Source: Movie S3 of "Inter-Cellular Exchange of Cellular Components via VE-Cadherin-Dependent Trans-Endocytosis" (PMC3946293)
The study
The authors tag VE-cadherin, the main adhesion protein of endothelial cell-cell junctions, with fluorescent proteins in cultured cells, mix differently coloured populations, and follow where the tagged protein goes and what its movement depends on.

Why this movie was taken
It tests the role of actomyosin contractility. Human umbilical vein endothelial cells (HUVECs) expressing VE-cadherin-EGFP (green) were co-cultured with HUVECs expressing VE-cadherin-TagRFPT (red). (−)-Blebbistatin, a non-muscle myosin II inhibitor, was added at 100 µM at 20 min on the clock (about frame 16 of 46). Both tags are on the cytoplasmic end of VE-cadherin. Three panels of the same field: left green, middle red, right merge. Live spinning disk confocal, 60x objective, single focal plane, one frame every 80 s for 60 min; printed clock runs from 00:00:00 to 01:00:00. No scale bar is visible in the frames shown. The drug addition is not labelled in the frames shown.

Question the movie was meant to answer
How do the green and red VE-cadherin signals at and around the contact between the cells behave before and after the drug is added?

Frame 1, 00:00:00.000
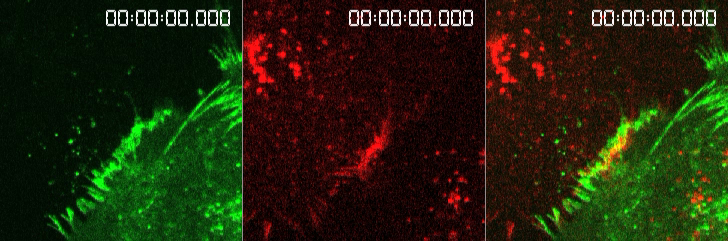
Two endothelial cells are holding each other through VE-cadherin, whose extracellular domains bind across the gap while catenins link its cytoplasmic tails to actin. Myosin II pulls on that actin, so the junction normally balances adhesion against tension from both sides. The EGFP-expressing cell lies below and to the right, and its TagRFPT-expressing neighbour lies above and to the left. Their signals only partly overlap along the contact: TagRFPT shows a compact patch with splayed fingers and a faint spike, while EGFP shows a serrated band. That mismatch is probably not biology, because the EGFP image appears to be out of sequence here, so unpaired cadherin cannot be inferred from it.

The contact appears to be under load: in both tags, separate fingers stand roughly perpendicular to the cell border. In other endothelial work, such junctions are attached to radial, contractile actin bundles. The long EGFP streaks farther up the border probably also follow actin bundles.

EGFP puncta already lie beyond the junction, over the neighbour, and TagRFPT puncta lie over the EGFP cell. Because both tags are cytoplasmic, a punctum inside the other cell would mean that whole cadherin, with its membrane, had been pulled off and engulfed, not just a shed ectodomain. In the same authors' COS7-HUVEC movie, EGFP-tagged cadherin puncta do leave the contact and travel into the neighbour. Here one still cannot exclude thin protrusions, overlapping cell edges or, for the TagRFPT puncta, autofluorescent lysosomes.

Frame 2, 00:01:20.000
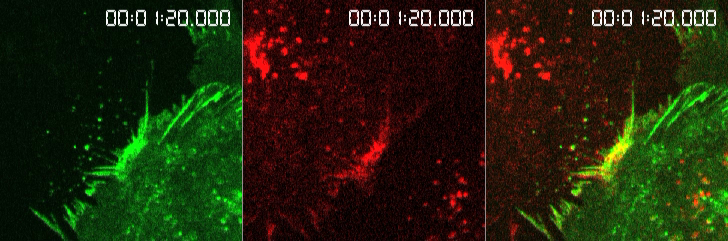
The two cells share a compact, heavily loaded contact while myosin II is still uninhibited, so this is baseline behaviour. VE-cadherin-EGFP forms a bright patch in mid-contact, with fingers splaying from it toward the neighbour, and TagRFPT has nearly the same patch and fingers. The TagRFPT pattern was already like this at 00:00, so the cells did not build the patch in the last 80 s; the apparent jump in EGFP comes from an image out of sequence. The matched shapes are what paired cadherins would give if actin on both sides pulled them into line.

A thin spike also reaches into the neighbour's territory from the patch's upper end. It carries EGFP and, more faintly, TagRFPT, so it is probably a tether of paired cadherin drawn out as the membranes are pulled apart, though an actin-driven protrusion held by the neighbour would look similar.

Beside the upper contact, the EGFP cell has a broad, thin sheet, probably a lamella, and these frames cannot show whether it is advancing. EGFP puncta lie over the neighbour, but none can be seen breaking off from a finger, so their origin remains open.

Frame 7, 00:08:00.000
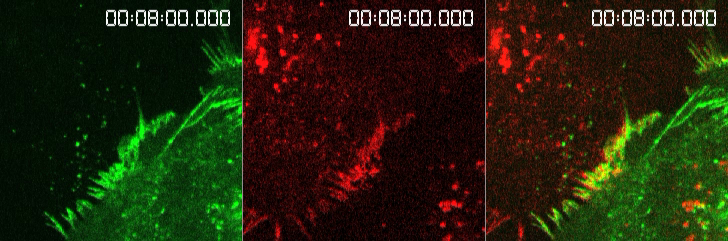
The two cells are still trading pull and adhesion with myosin II active, and their cadherins rearrange together. Over these minutes the compact VE-cadherin patch opens into a longer, looser comb of fingers in both tags, including the lower teeth. The TagRFPT image leads the EGFP image by about one frame in this part, so small differences between them should not be read as unpaired cadherin. The matched pattern suggests paired cadherins pulled into line by actin on both sides. The tether at the patch's upper end gradually shortens and fades, leaving a faint spot beyond its tip; a tether breaking into a fragment is possible, but no separation is resolved.

Farther up the border, the EGFP cell's thin sheet shrinks back while parallel cadherin fingers sharpen at its edge and shift toward its body. TagRFPT appears in those fingers too, so these are probably neighbour-anchored adhesions under tension. The long streaks below them carry EGFP without TagRFPT, so they show no pairing with this neighbour.

EGFP puncta remain over the neighbour with no clear increase, and no finger is seen shedding one, so transfer is compatible with these frames but not shown.

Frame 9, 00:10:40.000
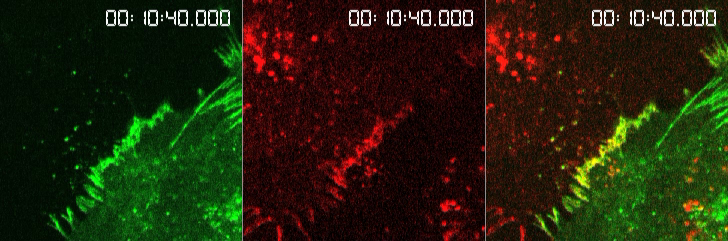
The two cells are gathering their shared cadherins into a tighter junction, still with myosin II uninhibited. The loose mid-contact comb narrows into a thin, continuous zigzag carrying both tags. TagRFPT shows this narrowing as gradual from about 09:20; the more sudden EGFP change at 10:40 comes from an image missing from its sequence. Paired cadherin clusters are probably being compacted as the overlap between the membranes shrinks. The lower fingers persist, so the border still appears to be loaded unevenly, and the tether thins to a trace.

As the band narrows, a group of TagRFPT puncta that had adjoined it stands apart on the EGFP cell's side, and several of these puncta also carry EGFP. This is the best candidate so far for neighbour cadherin being pulled off together with its bound partner, but a retained membrane fold or protrusion would look the same in one plane. The EGFP puncta over the neighbour now also show TagRFPT. In other epithelial and endothelial proteins, cross-over endocytosis makes double-membrane vesicles holding junction protein from both cells (PMC5557494), which would give this pairing. Their number does not increase.

Farther up the border, the long EGFP-only streaks move toward the EGFP cell's body and fan apart, consistent with continued contractile pull inside that cell.

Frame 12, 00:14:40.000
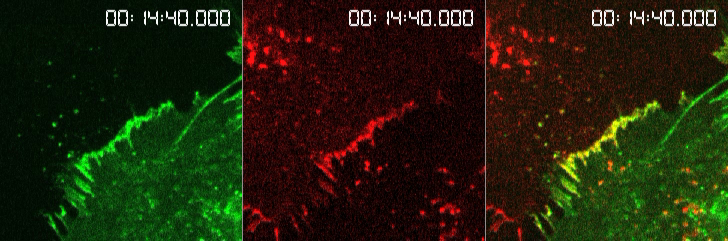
The cells are still tightening their shared junction with myosin II uninhibited. The paired cadherins thin into a straighter, nearly continuous line that shifts slightly toward the neighbour, while the loaded fingers persist at the lower end. Short spurs now point from the line into the EGFP cell, where actin bundles probably pull on them. An EGFP punctum lies just beyond the tip of the longest spur, but one frame cannot show that it pinched off.

The TagRFPT puncta on the EGFP side stay behind as the junction moves away, become rounder and more scattered, and carry EGFP as well. About ten now lie well inside the EGFP cell near this contact, against one to three in the first eight minutes. This weakens the retained-fold idea and favours vesicles of paired cadherin taken up by the EGFP cell, though their release was not resolved.

Beside the lower fingers, the EGFP cell pushes out a faint sheet by 12:00 that widens by 13:20 and withdraws by 14:40. In other endothelial work, Arp2/3 drives such brief junctional lamellipodia (PMC5738342). Farther up, the fan of EGFP-only streaks thins to one dominant streak, so tension is probably being redistributed. EGFP puncta over the neighbour do not increase.

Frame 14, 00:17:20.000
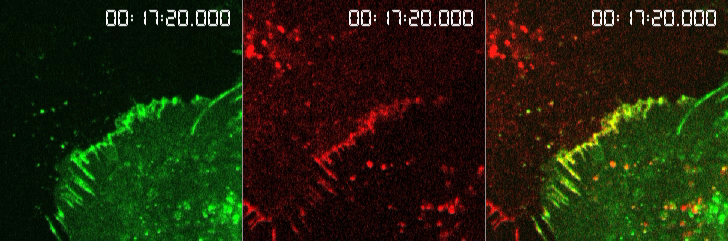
The two cells are loosening the upper half of their junction before blebbistatin arrives. By 16:00 the single cadherin line there begins to open, and by 17:20 it is a wider mesh of small loops carrying both EGFP and TagRFPT. The cells' edges probably overlap more there, spreading paired cadherins over a broader area; in other endothelial work, such overlaps form reticular junctions. The tightening seen earlier was therefore reversible.

The EGFP cell also fills the notch at the upper end of the contact, and its thin sheet spreads around the lower fingers at 17:20, probably by actin-driven protrusion. Those fingers keep their orientation, so tension there seems to persist, while the long streak farther up shortens from its inner end.

The longest spur shrinks back toward the junction, leaving a punctum nearby but no resolved pinch-off. TagRFPT puncta remain inside the EGFP cell's outline, consistent with vesicles, and EGFP puncta over the neighbour do not clearly increase.

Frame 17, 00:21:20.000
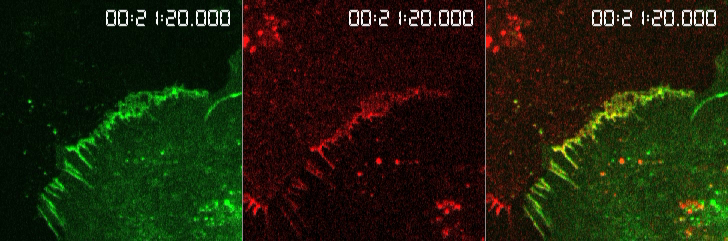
The cells keep broadening their overlap at the upper junction, and this begins before blebbistatin. By 18:40 the paired cadherins have spread from the small loops into a wide meshwork. It is broadest at 20:00, the nominal time of drug addition, and by 21:20 has resolved into a net with clear holes. EGFP and TagRFPT share this area, consistent with cadherins bound across overlapping membranes, so the widening cannot be credited to the drug. The field jumps and the neighbour's TagRFPT dims between these last two frames, so a focus change may help the holes stand out.

At the lower end, the EGFP and TagRFPT fingers become thinner and more separate but keep their orientation. Either contractile load persists or existing actin bundles hold their shape; 80 s may be too short for the inhibitor to act fully.

The long streak keeps shortening from its inner end and now curves, while the EGFP cell extends a sheet beside it, probably as local tension eases and actin pushes out. Fewer EGFP puncta are visible over the neighbour, about 10 against 18 at 17:20, though part of that fall comes with the focus change. TagRFPT puncta remain inside the EGFP cell, about 14 near this contact, most of them gathered before the drug, and a few lie in a row, perhaps along a cytoskeletal track.

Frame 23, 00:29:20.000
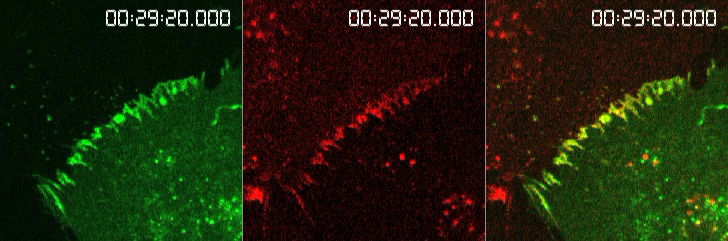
The junction is probably losing contractile load as blebbistatin takes hold, and several cadherin structures relax over the same few minutes. The streak farther up the border stays a smooth arc until about 24:00, then bends sharply and kinks by 29:20, as a slack bundle would. Most lower fingers shorten into stubby clumps, although the lowest pair stays long, so release is uneven or some bundles hold without active motors. In the neighbour, a separate comb of TagRFPT fingers collapses into a compact clump.

The broad net also narrows, its holes closing from about 24:00, leaving a row of short spurs with bright nodes carrying both tags. Paired cadherins therefore stay engaged while probably coalescing as the overlap shrinks. Beside the junction's upper end, a gap opens as the EGFP cell's edge withdraws. The net had changed before the drug too, so its narrowing alone is weaker evidence.

Doubly labelled EGFP puncta persist over the neighbour, some near the border. Inside the EGFP cell, TagRFPT puncta gather beside EGFP puncta, perhaps in endosomes, and their number stops rising, from about 14 to about 10. That would fit an end to new uptake from this junction, but a balance of uptake and clearance would look the same.

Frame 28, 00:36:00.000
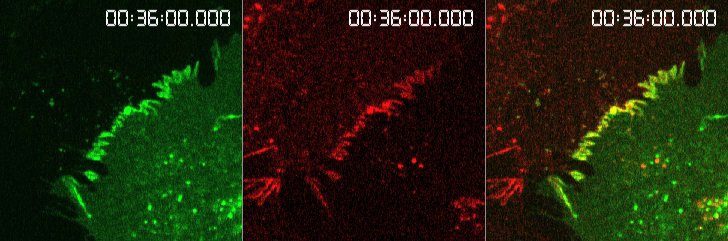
With blebbistatin probably established, the cells keep their junction but lose its regular shape. The border still bows toward the neighbour, but less than at 29:20, and its lower half is nearly straight. The remaining net becomes a row of short, blunt teeth beside a thin mid-contact line, all carrying both tags, so the cadherins stay paired without full myosin II pull. The smaller lower fingers shorten, and the kinked streak farther up loses much of its bent end.

Adhesion now fails locally: the upper gap deepens, and by 34:40 a new one opens between the lowest teeth. The EGFP cell meanwhile spreads a sheet around its last long finger, probably by actin assembly.

The neighbour's compact TagRFPT clump reopens into a fan of streaks from 32:00, so its earlier collapse was weak evidence of lost tension.

EGFP puncta over the neighbour hold steady at about 14. Some are faint specks just across the upper border where the net has narrowed, so continued release there cannot be excluded. TagRFPT puncta inside the EGFP cell stay near ten. That cell's own EGFP puncta look larger and brighter at 34:40, but partly return by 36:00, so a focus shift is likelier than endosome accumulation.

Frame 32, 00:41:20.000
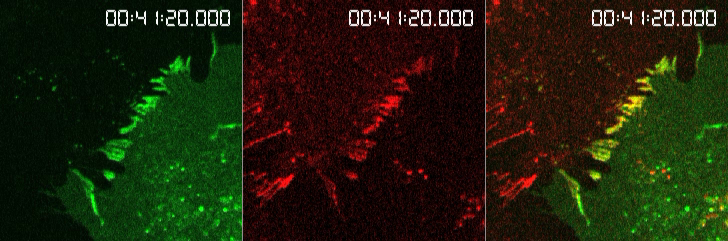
The cells keep their cadherins paired, but the junction breaks into separate adhesion sites, probably because reduced myosin II pull no longer organises it into a continuous line. From 38:40 the bright mid-contact node opens, and by 41:20 much of the line has become short oblique teeth, each carrying EGFP and TagRFPT. Over the same minutes the border loses its bow toward the neighbour and becomes nearly straight. The lowest teeth merge into a looped cluster, probably around locally overlapping membranes. The gaps at both ends stay open without tearing the contact apart, so the remaining bonds still hold.

The EGFP cell's last long finger bends at mid-length, as a slackening bundle might, while the sheet around it keeps spreading, so protrusion continues. The neighbour's TagRFPT streaks persist and bunch together, suggesting that existing actin bundles can outlast strong contraction.

EGFP puncta over the neighbour keep their number, about 15 against 14 at 36:00, and only look slightly dimmer, while the EGFP cell's diffuse signal is steady. Transferred material therefore seems neither to accumulate nor to clear quickly. TagRFPT puncta remain inside the EGFP cell without clear increase, and that cell's own puncta show no lasting change.

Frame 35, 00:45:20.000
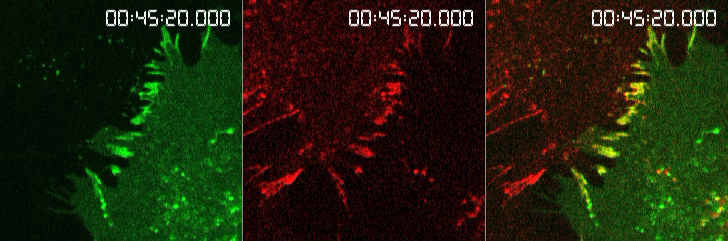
With myosin II probably still inhibited, the EGFP cell protrudes along the contact while its paired cadherins keep holding. Its upper edge advances, partly filling the base of the upper gap and steepening the border, while mid-contact now sags into the EGFP cell, the reverse of its earlier bow toward the neighbour. The cadherin node at the upper edge draws out into upright spikes by 44:00. Along mid-contact, teeth carrying both tags become straighter and more clearly separated. Actin protrusion around surviving adhesions could produce this, but the straight spikes suggest that residual tension or existing bundles still guide them, so the junction is not simply slack.

At 45:20 the EGFP cell also extends a thin sheet past the lower cluster toward the neighbour, without matching TagRFPT, probably a new lamella. The last long finger straightens and becomes beaded, weakening the earlier reading of its bend as progressive slackening; its cadherin may be breaking into clusters.

EGFP puncta persist over the neighbour, and TagRFPT puncta persist inside the EGFP cell, without clear increase or resolved release.

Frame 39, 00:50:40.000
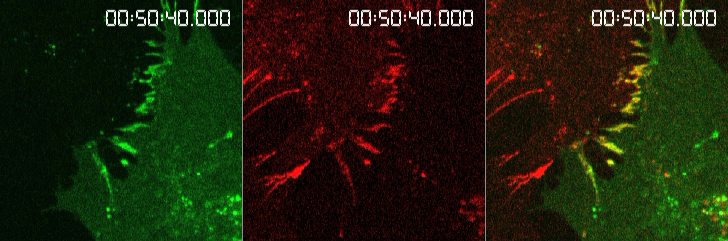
The EGFP cell redirects its protrusion while its paired cadherins hold, so actin-driven spreading evidently continues under probable myosin II inhibition. The thin sheet beyond the lower cluster withdraws by 48:00, so that lamella was brief. The cluster itself resolves into separate oblique fingers carrying both tags. Around the long finger, another sheet widens, most clearly at 49:20, and by 50:40 meets the neighbour's edge near the finger's outer end, where EGFP and TagRFPT now lie together. This may be the start of a new adhesion, or only overlapping edges.

At the upper end, the EGFP cell narrows the gap while its outer margin retracts, so it is reshaping rather than spreading everywhere. The neighbour meanwhile thins and opens an oval gap between its TagRFPT streaks, which now span it like taut supports. The long finger becomes smoother and thinner, which weakens the idea that it was fragmenting; the puncta beyond its inner end carry mainly EGFP.

EGFP puncta over the neighbour stay at about 11, and the TagRFPT puncta that persisted inside the EGFP cell dwindle to about three. The stable first population and falling second give no sign of new transfer, but loss of focus could hide it.

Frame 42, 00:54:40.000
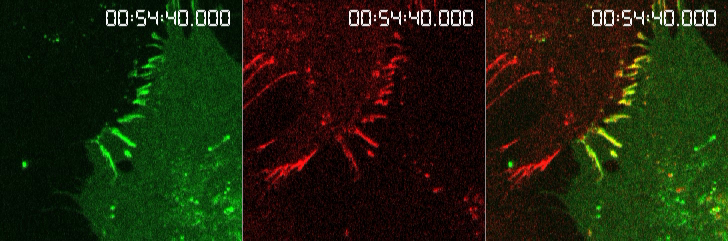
The EGFP cell consolidates its lower contact while withdrawing its free edge, so adhesion and protrusion are still being remodelled with myosin II probably inhibited. Where its sheet met the neighbour, EGFP and TagRFPT sharpen into a small node by 53:20 and persist, which favours a new adhesion over simple edge overlap. The long finger shortens gradually from its inner end in both tags, so its paired cadherins probably shift or disassemble together. The cell's sheet also fills much of the space beside this finger, leaving a round hole by 54:40. Its outer margin meanwhile pulls back, leaving thin processes, probably retraction fibres. Mid-contact teeth stay doubly labelled and become shorter and more distinct.

A large, very bright body appears beside the neighbour's streaks at 52:00 and stays, and a blurred one appears near the retracting edge only at 53:20. Both arrive between frames, away from the junction, and lack TagRFPT, unlike the puncta seen so far. They may not be cadherin at all: blebbistatin dissolves only to about 10 µM, and its precipitates fluoresce in the GFP channel and stick to surfaces (PMC4886532). Drug precipitate is therefore the likeliest reading at 100 µM, with cell fragments next. TagRFPT puncta inside the EGFP cell stay sparse, and fewer EGFP puncta remain in view over the neighbour, whose contents are drifting out of the field.

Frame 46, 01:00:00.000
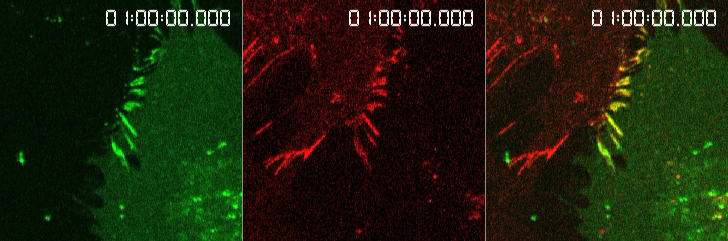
The EGFP cell withdraws its lower free edge while its paired cadherins still hold the main contact. The margin pulls back gradually and becomes scalloped by 01:00:00, widening the open space beside the neighbour's persistent TagRFPT streaks. The sheet beyond the long finger disappears, and the node there thins and separates from the fingers from 57:20, leaving faint traces. This corrects the earlier reading of a lasting new adhesion. The long finger shortens and thickens, while a small cluster beside it elongates into another finger carrying both tags, so cadherin is probably redistributing along surviving actin bundles. Mid-contact teeth remain paired, and the border, which had sagged into the EGFP cell, straightens.

A second bright body without TagRFPT appears at a different position in each frame from 57:20, and the first changes shape. Drifting drug precipitate or cell fragments explain this better than transfer.

Over the hour, pairing outlasts the drug. TagRFPT puncta inside the EGFP cell near the contact rose before addition, from one to three to more than ten, and did not rise afterwards; only about two remain. EGFP puncta over the neighbour fell mostly before addition, then held. This fits myosin-dependent uptake, but release was never resolved and there is no untreated comparison. Blue light can also inactivate blebbistatin, so inhibition may be incomplete.

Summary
VE-cadherin pairs across the border between two endothelial cells, while catenins link its tails to actin that myosin II pulls. With myosin II uninhibited, the junction remodels within minutes: a compact patch with splayed fingers and a tether (01:20) opens into a comb (08:00), then tightens into a zigzag (10:40) and a thinner line (14:40). From 16:00 it loosens into a broad net, probably where the membranes overlap, and this starts before blebbistatin. After the nominal addition at 20:00, the EGFP-only streak farther up the border kinks, most lower fingers shorten and the net narrows (29:20), probably as contractile load falls. The border then flattens and breaks into separate teeth (41:20), sags into the EGFP cell (45:20), and straightens by the end. EGFP and TagRFPT stay together in these teeth until 01:00:00, so adhesion outlasts the treatment. Brief lamellae appear before and after addition, so protrusion continues. The first eight EGFP images are out of step with TagRFPT, so early mismatches between the tags are not biological.

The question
Largely, though not conclusively. Before the drug, the cells share a dynamic junction, and puncta lie on both sides of it. Most informatively, TagRFPT puncta left behind as the junction moved (09:20–14:40) carry EGFP too and rise from one to three to more than ten inside the EGFP cell. EGFP puncta over the neighbour also carry TagRFPT. Vesicles of paired cadherin from both cells would look like this, as in cross-over endocytosis of other junction proteins (PMC5557494). After the drug, the junction becomes discrete, doubly labelled teeth (41:20, 01:00:00); the TagRFPT puncta stop accumulating, stay near ten until 36:00 and dwindle. That fits reduced transfer with slow clearance. However, release was never resolved at 80 s per frame, whereas the authors' 13 s COS7-HUVEC movie shows puncta leaving the contact. EGFP puncta over the neighbour fell mainly before addition (about 23 to 13), then held near 10–15 until about 50:00; their later loss is partly drift out of the field. A focus jump at addition and no vehicle control leave myosin II dependence unproven. The late large bodies lack TagRFPT and are probably blebbistatin precipitate.

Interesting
First, oriented, doubly labelled fingers persist 40 minutes after addition, and one elongates late. Stable actin bundles or incomplete inhibition could explain this: the dose is about ten times the drug's solubility, and light used to excite GFP inactivates it (PMC4886532). The persistence is clear, the cause uncertain. Actin imaging, laser cutting and a soluble, light-stable derivative such as para-aminoblebbistatin would separate them.

Second, the junction cycles between a line and a net while short-lived sheets appear nearby. In other endothelial work, Arp2/3-driven lamellipodia overlap the neighbour, form VE-cadherin plaques and then retract into the junction (PMC5738342). I am fairly confident of the cycling before the drug, but not of this cause. Arp2/3 inhibition with fast three-dimensional imaging and membrane markers would test it.

Third, the neighbour forms long TagRFPT streaks without matching EGFP, spanning a gap that opens in its own sheet (45:20, 01:00:00). Dim TagRFPT beyond the streaks hints at another expressing cell as their partner, though out-of-focus signal could do the same. The EGFP cell's own long streaks likewise lack TagRFPT. The streaks are clear, their partners unknown. Staining total VE-cadherin, actin and paxillin, with a membrane dye, would show whether other cells lie there.

